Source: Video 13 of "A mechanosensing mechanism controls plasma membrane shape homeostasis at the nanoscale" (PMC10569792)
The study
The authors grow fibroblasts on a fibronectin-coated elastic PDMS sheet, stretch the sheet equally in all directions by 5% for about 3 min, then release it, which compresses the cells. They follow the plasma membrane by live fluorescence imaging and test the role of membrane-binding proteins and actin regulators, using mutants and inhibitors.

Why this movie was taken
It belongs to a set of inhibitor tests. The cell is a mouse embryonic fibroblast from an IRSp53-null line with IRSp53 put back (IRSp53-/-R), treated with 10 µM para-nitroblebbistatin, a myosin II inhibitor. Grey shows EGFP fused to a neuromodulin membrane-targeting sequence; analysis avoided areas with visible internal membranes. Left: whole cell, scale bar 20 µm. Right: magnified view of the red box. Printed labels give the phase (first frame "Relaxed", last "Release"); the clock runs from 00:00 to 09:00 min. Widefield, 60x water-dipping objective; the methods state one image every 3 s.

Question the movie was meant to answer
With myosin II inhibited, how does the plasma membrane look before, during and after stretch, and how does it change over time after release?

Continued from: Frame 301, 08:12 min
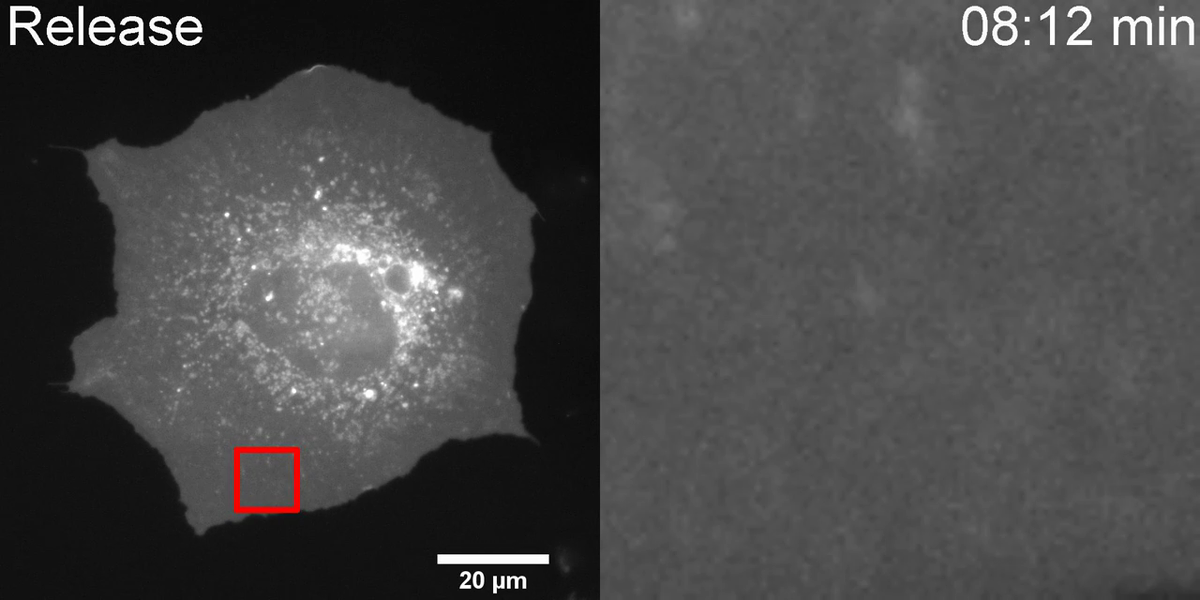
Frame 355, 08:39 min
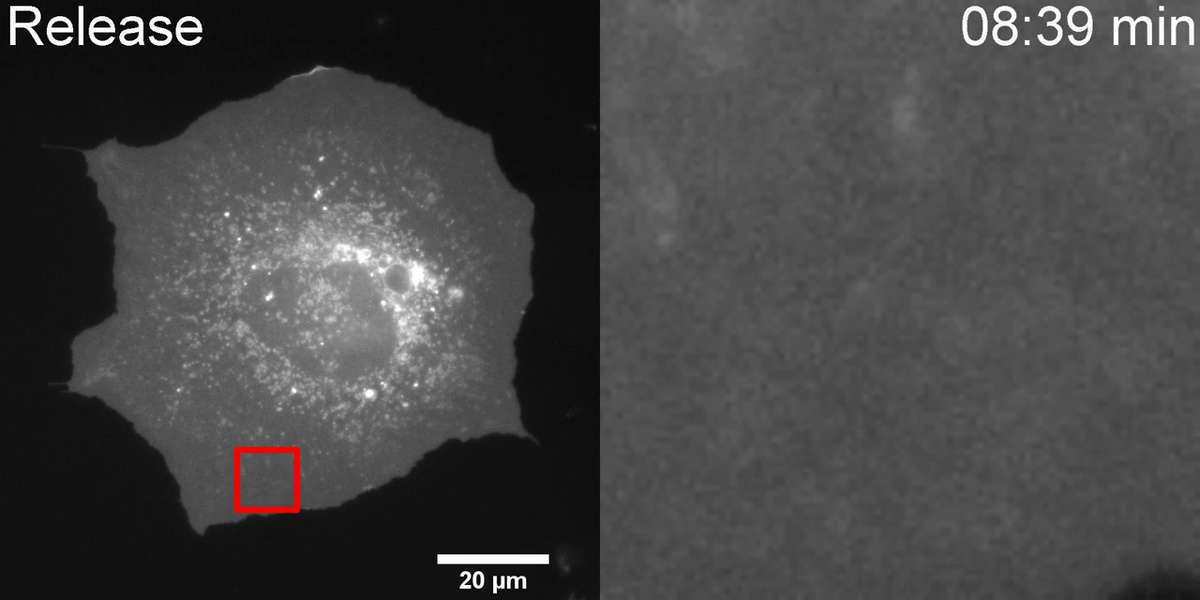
The fibroblast's flat membrane stays near its resting state, and the steady changes are at the margin. Along the blunt apex opposite the magnified region, the tag-rich rim keeps building and by 08:39 is about twice as bright as the membrane behind it. It probably marks a ruffle or folded edge with overlapping membrane. In fibroblasts released slowly from stretch, surplus membrane also gathers at the cell edge (PMC4490354), but this rim comes more than a minute after release, so ordinary ruffling is at least as likely.

Beside the magnified region, the free edge retracts by about half a micrometre over 27 s, so the cell-free gap at the region's outer corner widens. The spots inside barely move, so this is local retraction rather than whole-cell drift. It is probably edge turnover, with actin disassembly or membrane tension outpacing protrusion: the same gap has opened and closed earlier since release. The total cell area does not change, which argues against a cell-wide response.

The pair and cluster toward the cell interior persist, sharpening and softening without a trend, and the central remnant stays faint in place. With no new buds appearing, even as the nearby edge retracts, the extensive recovery holds while myosin II is inhibited.

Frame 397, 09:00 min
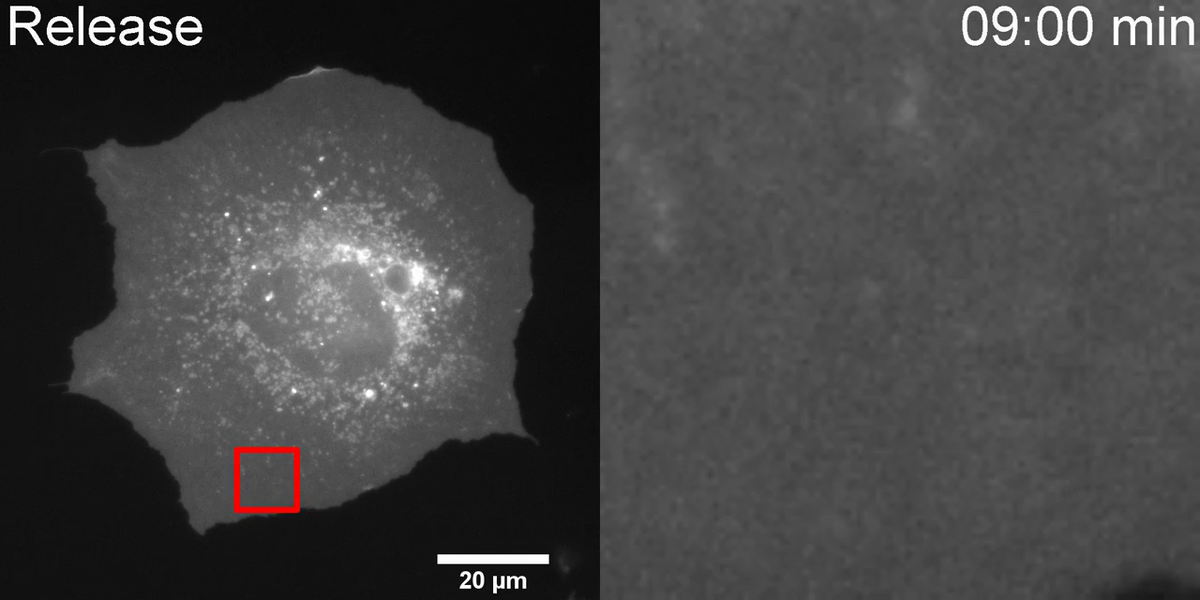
The fibroblast ends the movie in a near-resting state, three minutes after release. Its peripheral membrane stays largely smooth, its corners barely move and no new buds appear. The edge beside the magnified region does not retract further and holds its new position with small fluctuations, so that retraction was brief and local. The outline stays about 3% smaller in area than before stretch, so the margin has not regained all the ground it lost. The tag-rich rim along the apex opposite the magnified region stops brightening but remains, so some membrane is still folded or ruffled there.

The pair and cluster toward the cell interior remain in place, varying only in sharpness, and the central remnant stays near the limit of detection. One of the pair was present before release and is probably a vesicle; the cluster lies where one was seen at rest; the central remnant is probably what is left of a slow bud. Complete recovery is therefore not shown.

Most release-induced buds thus disappeared with myosin II inhibited, so strong myosin contractility is probably dispensable for their removal. Whether it affects the rate needs untreated cells, and the part played by actin polymerisation remains an inference here.

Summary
A spread fibroblast has little spare plasma membrane area, so stretch makes it draw on membrane reserves, and release makes it store surplus. Here the cell rested with smooth peripheral membrane and only a few spots (00:00-02:00). At 03:00 the cell body was stretched by 5-6% along each axis, yet the outline grew by less than 2%, because blunt lobes and corners slipped back relative to the sheet. This shape held through 05:00, so adhesions and passive resistance of actin and membrane probably carried the load with myosin II inhibited. At 06:00, after release, about 150 bud-like spots dotted the periphery, and the outline was about 7% smaller than at rest. About two-thirds of these spots were gone by 06:24; slower ones faded separately over the next minute or more. Meanwhile the edge re-advanced, fast at first and slowing by about 07:00, to within 3% of the resting area. From 07:45 to 09:00 the membrane stayed largely smooth, with no new buds, while a tag-rich rim, probably a ruffle, built up along one part of the margin. Bud flattening is the likeliest route of recovery, with spreading taking up some surplus, perhaps driven by actin polymerisation, but this movie shows neither actin nor forces.

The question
The movie answers this partly: clearly for appearance, less so for completeness and mechanism. With myosin II inhibited, the membrane is smooth at rest (00:00) and under stretch (04:00), apart from a few spots. Release brings new bud-like spots (06:00). Fewer remain by 06:51, and few and faint ones by 07:45-09:00. Strong myosin II contractility therefore seems dispensable for most of the recovery. One of the lasting pair can be followed from rest through stretch, so it is probably a vesicle; the central remnant had no counterpart under stretch and is probably a slow bud. Focus drift near 07:45 obscures part of the end-point. In the study's movies of a human fibroblast without inhibitor and an IRSp53-null cell expressing tagged IRSp53, most buds also fade within one to two minutes, whereas several persist to 09:00 in the CK-666 (Arp2/3 inhibitor) movie. That fits actin dependence rather than myosin dependence, but these are single cells, some of another type, and drug action was not checked here, so a normal rate is not established.

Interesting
1. The unanchored edge slips back under stretch and re-advances once released. Membrane tension may gate protrusion without strong myosin activity, and the re-advance may absorb surplus membrane. The shape change is clear; the cause is moderately likely. Tension-reporting dyes or tether pulling, with and without Arp2/3 inhibition, would test it.

2. Buds vanish on separate schedules, from seconds to about 90 s. This suggests local control by bud size or actin recruitment rather than one cell-wide signal. Confidence is moderate, since focus changes confuse some cases. Two-colour imaging of membrane with actin or IRSp53, using TIRF or confocal z-stacks, could relate recruitment to each bud's lifetime.

3. A rim along one stretch of margin brightens from about 07:00 and reaches twice the brightness of the membrane behind it by 08:39. Surplus membrane may move to the edge late in recovery, or a ruffle may form there independently. The brightening is clear; its link to release is uncertain. Side-view imaging, and unstretched cells under the same light and drug, would separate these.

